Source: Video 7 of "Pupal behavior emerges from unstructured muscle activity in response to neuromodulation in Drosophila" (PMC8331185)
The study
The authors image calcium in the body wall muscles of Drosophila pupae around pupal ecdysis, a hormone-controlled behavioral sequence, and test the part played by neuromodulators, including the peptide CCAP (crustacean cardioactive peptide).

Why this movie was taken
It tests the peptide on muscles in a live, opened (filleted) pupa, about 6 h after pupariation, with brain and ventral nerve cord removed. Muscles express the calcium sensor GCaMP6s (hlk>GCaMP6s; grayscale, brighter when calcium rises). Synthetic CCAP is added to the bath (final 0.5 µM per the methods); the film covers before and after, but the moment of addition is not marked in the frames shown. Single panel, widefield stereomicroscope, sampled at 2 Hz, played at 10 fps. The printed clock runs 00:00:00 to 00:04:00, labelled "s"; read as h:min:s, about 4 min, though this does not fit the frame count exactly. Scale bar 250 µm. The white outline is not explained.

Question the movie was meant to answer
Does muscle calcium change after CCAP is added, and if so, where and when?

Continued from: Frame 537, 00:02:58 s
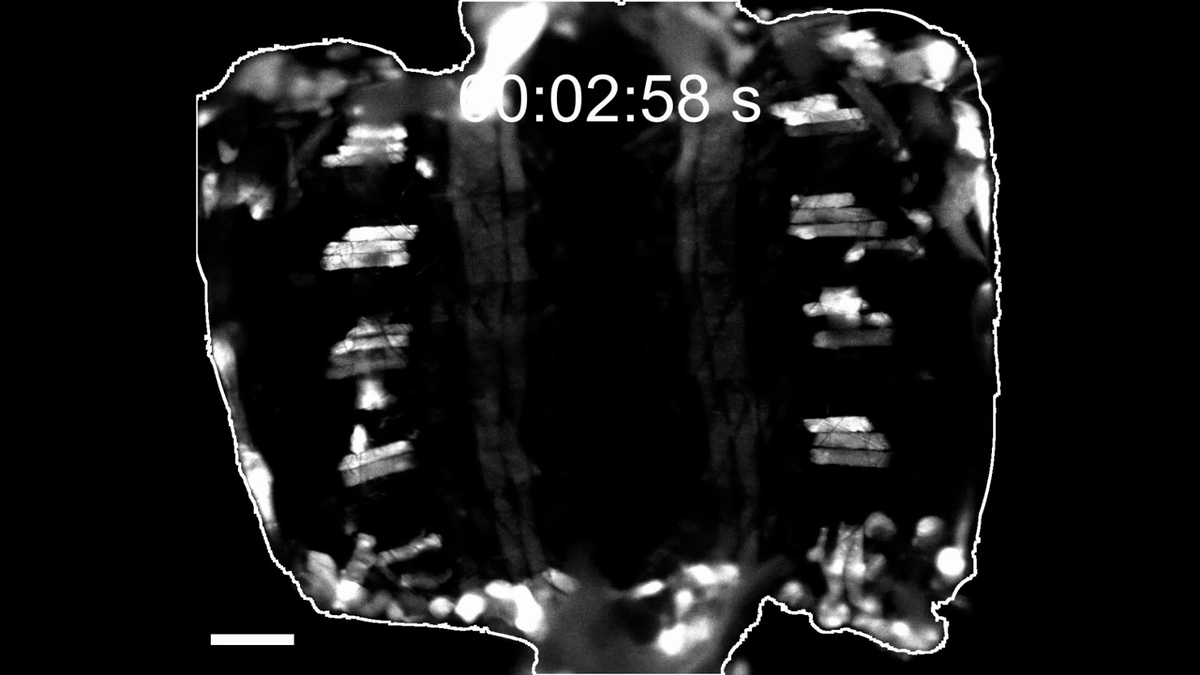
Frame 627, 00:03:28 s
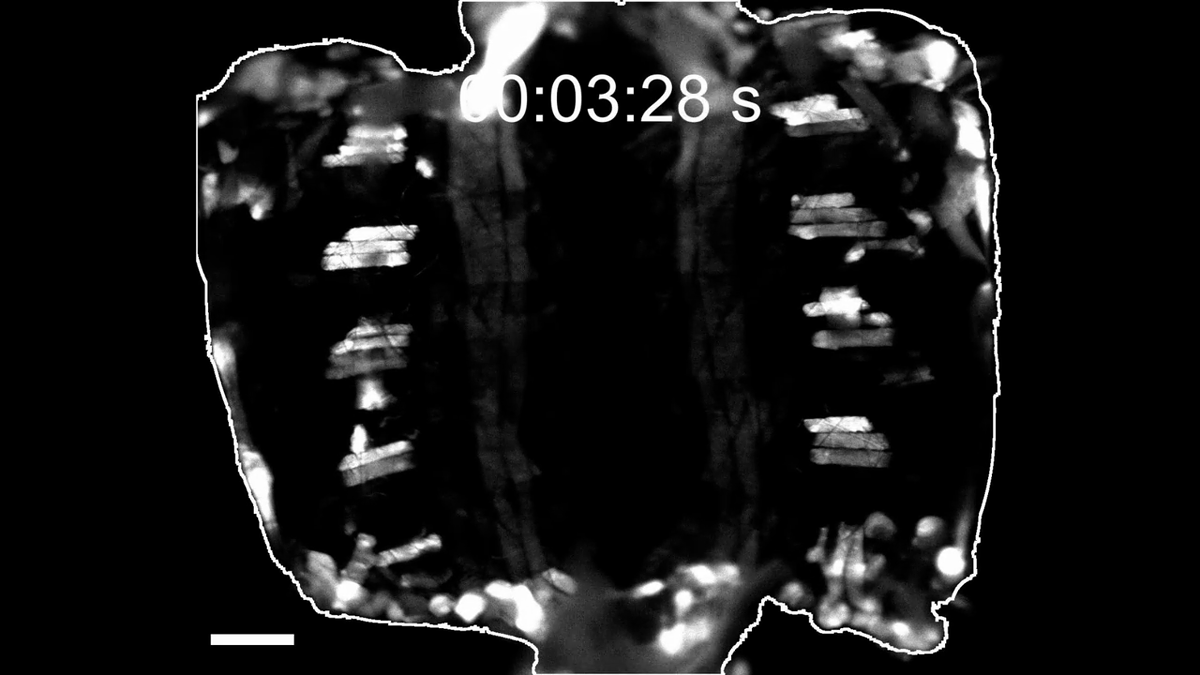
CCAP's presumed action is still recruiting muscle about 3 min after addition began. On the slower flank, a small fiber lying lateral to the transverse groups, between the third and fourth, was only a faint spot at 2:58. It brightens in steps, first to about 3:10, then after a slight dip more steeply from 3:20 to 3:28, when its whole length is visible. It lies outside the regular transverse groups, so it is probably a different lateral muscle, which widens the set of responsive fibers. Its late, local onset fits a fiber with a higher threshold or fewer receptors, although slower peptide access or spontaneous late activity could also explain it.

The fibers recruited earlier keep a high average GCaMP6s signal but not a flat plateau. The leading flank's foremost fiber loses about a quarter by 3:18 and then recovers, the fiber crossing the slower flank's bright block dips near 3:05 and 3:22, and the slanting fiber dips near 3:16 and rises again. The hindmost fiber of the slower flank's third group gains a little more. These dips are not simultaneous, so each fiber appears to balance its own calcium supply and removal. Fiber ends move very little. The longitudinal columns remain dim, so even this late spread has not reached them.

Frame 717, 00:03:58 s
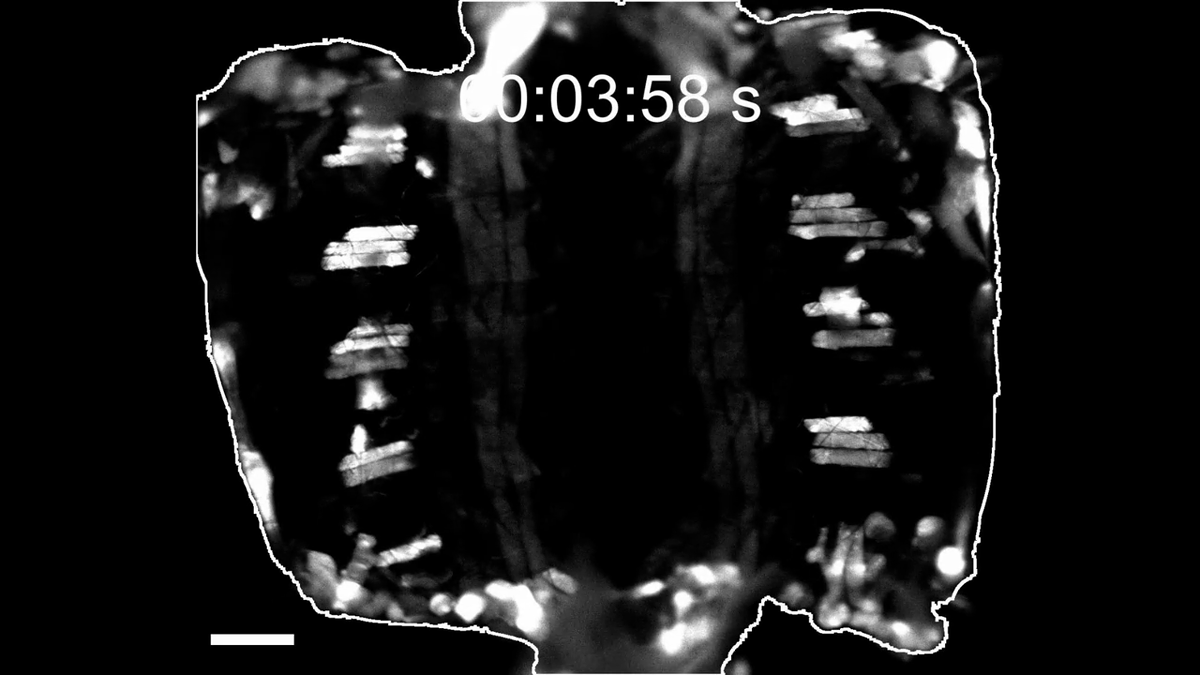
The small late-responding fiber on the slower flank, lateral to the third and fourth groups, reaches its calcium peak at about 3:32 and then partly clears it. Its GCaMP6s signal drops to about a third of the peak by 3:48, then climbs back to about half by 3:56, so it fluctuates rather than giving a single brief event. Two still smaller spots of flank muscle, one just in front of it and one farther back beyond the fourth group, brighten slowly over the same period, so recruitment of small lateral muscles is probably still spreading.

The fall takes over ten seconds while focus is unchanged and neighbours do not fall with it, so removal overtook calcium entry or release in that fiber alone. Larger transverse fibers do the same more weakly: the leading flank's foremost fiber dips by about a quarter near 3:52 and recovers by 3:58. Muscle in this opened preparation can therefore still lower its calcium. The high average signal in the transverse groups, now lasting about 2 min, probably reflects continuing drive working against this clearance. The longitudinal columns keep fading slowly and stay dim. Transverse fiber ends have drawn in by at most a few micrometers, about 2% of fiber length, in the clearest groups, so the sustained response is nearly isometric.

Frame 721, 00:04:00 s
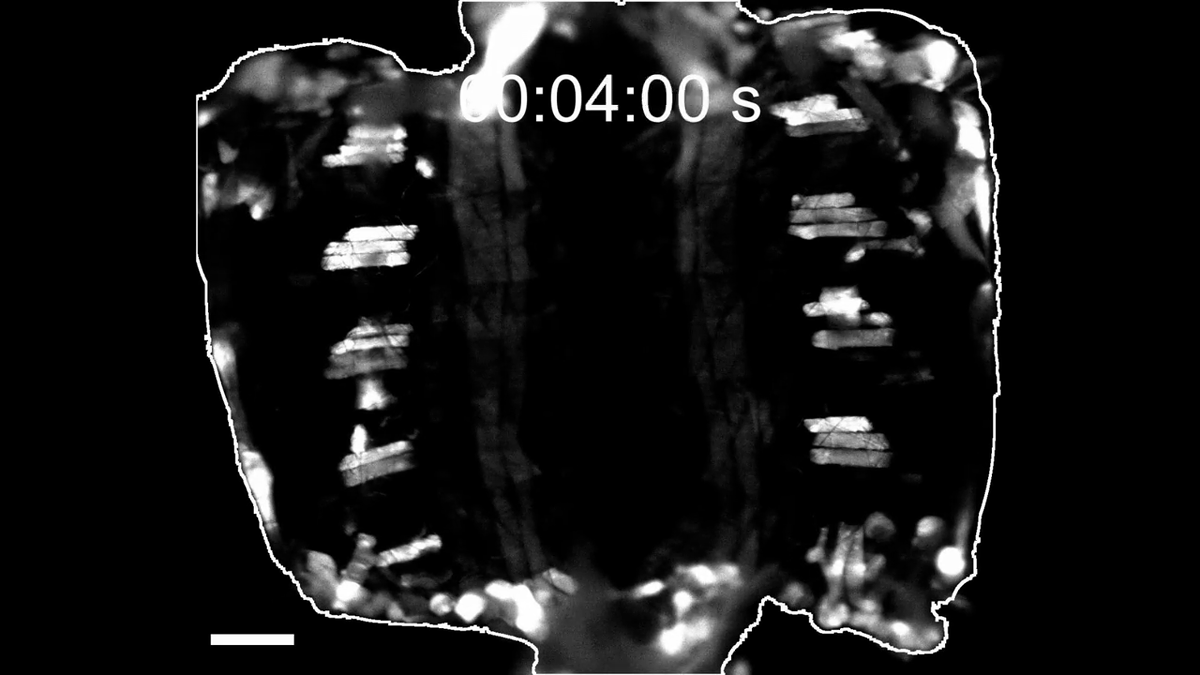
The muscles did not visibly change over these last 2 s beyond their usual small fluctuations. The transverse fibers on both flanks hold their raised GCaMP6s signal, the small lateral fiber is still faintly loaded at about half its peak, the two tiny spots near it are at their brightest, and the longitudinal columns remain dim, only slightly above their level before the addition.

The film therefore ends with the response still in progress, about 3.5 min after CCAP addition began, so it cannot show how long the fibers would stay loaded or whether washing out the peptide would let them recover. Calcium did change after addition: it rose after a lag of roughly 40 s, mainly in the transverse fibers, and then stayed high on average, fluctuating from fiber to fiber, with almost no shortening. With brain and nerve cord removed, that drive must be peripheral, probably CCAP receptor signalling in these fibers or their cut terminals. The terminals are a real candidate: in larvae, glutamatergic motor neurons that make the CCAP receptor form synapses on body wall muscles [PMC5720592]. Telling those two sites apart, and ruling out a delayed effect of the fluid addition, would need receptor knockdown in muscle and a vehicle control, neither of which is shown here.

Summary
Larval body wall muscle fibers shorten when motor neuron glutamate raises their calcium, and peptides such as CCAP can adjust that excitability. With brain and nerve cord removed, any drive here must be peripheral. Until 0:23 the fibers rested at low calcium, apart from bright, probably damaged tissue along the edges. The caption then marks CCAP addition (to about 0:33). The bath disturbance shifted and blurred the tissue without setting off a flash or wave, but it left the longitudinal columns beside the midline somewhat brighter than before; they then faded slowly and stayed dim. From about 1:02 to 1:06, transverse fibers in the flanks began loading calcium, first in two anterior segments of one side. By 2:00 most segments on both sides had joined, posterior groups taking off before the main mid-body rise, and late fibers filled in through about 2:58. The groups kept high average calcium to 4:00 while single fibers dipped and recovered at different times, with almost no shortening. A small lateral fiber, faint from 2:38, peaked near 3:32, fell to about a third and partly recovered.

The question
Yes: muscle calcium rose after CCAP addition. A clear rise began about 40 s after the caption appeared, spread over the next 1.5 min and persisted to the end. It arose mainly in the segmentally repeated transverse fibers of both flanks, plus a slanting posterior fiber and, late, small lateral muscle. Comparing 0:00 and 0:34 with 1:34, 2:58 and 4:00 shows this. The longitudinal columns brightened only during the addition itself, when the tissue moved, so whether they had a small, fast calcium rise is undecided. Times follow the printed clock; if frames were really taken at 2 Hz, all intervals are about 1.5 times longer. The movie answers only partly whether CCAP was the cause: this is one preparation, with no vehicle control or washout, and it cannot separate action on the fibers from action on cut nerve terminals, some of which probably carry the CCAP receptor, as in larvae [PMC5720592].

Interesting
1. Neighbouring transverse fibers switched on tens of seconds apart, and posterior groups took off before the main mid-body rise. Fibers probably differ in receptor level or excitability. I am confident of the stagger, less of its cause. Repeating the addition under fast, uniform perfusion while mapping receptor expression would test whether the order is reproducible.

2. Recruited fibers fluctuated individually on top of the high signal: some lost a quarter to more than half of it and recovered within tens of seconds, while inert tissue was steady. The drive is therefore not simply tonic, and clearance still works. Cycles of store release or bursts from cut terminals could explain it. Blocking glutamate receptors or transmitter release during CCAP would separate these.

3. Transverse fibers held high calcium for minutes yet shortened by at most about 2%. Contraction may be nearly isometric or weak, or calcium may be poorly coupled to the myofibrils. In the study's intact pupae, similar flank groups stay bright together during the Brace movement, so CCAP may favour a bracing state; that link is a guess. Force measurement, a lower-affinity sensor and peptide washout would help.

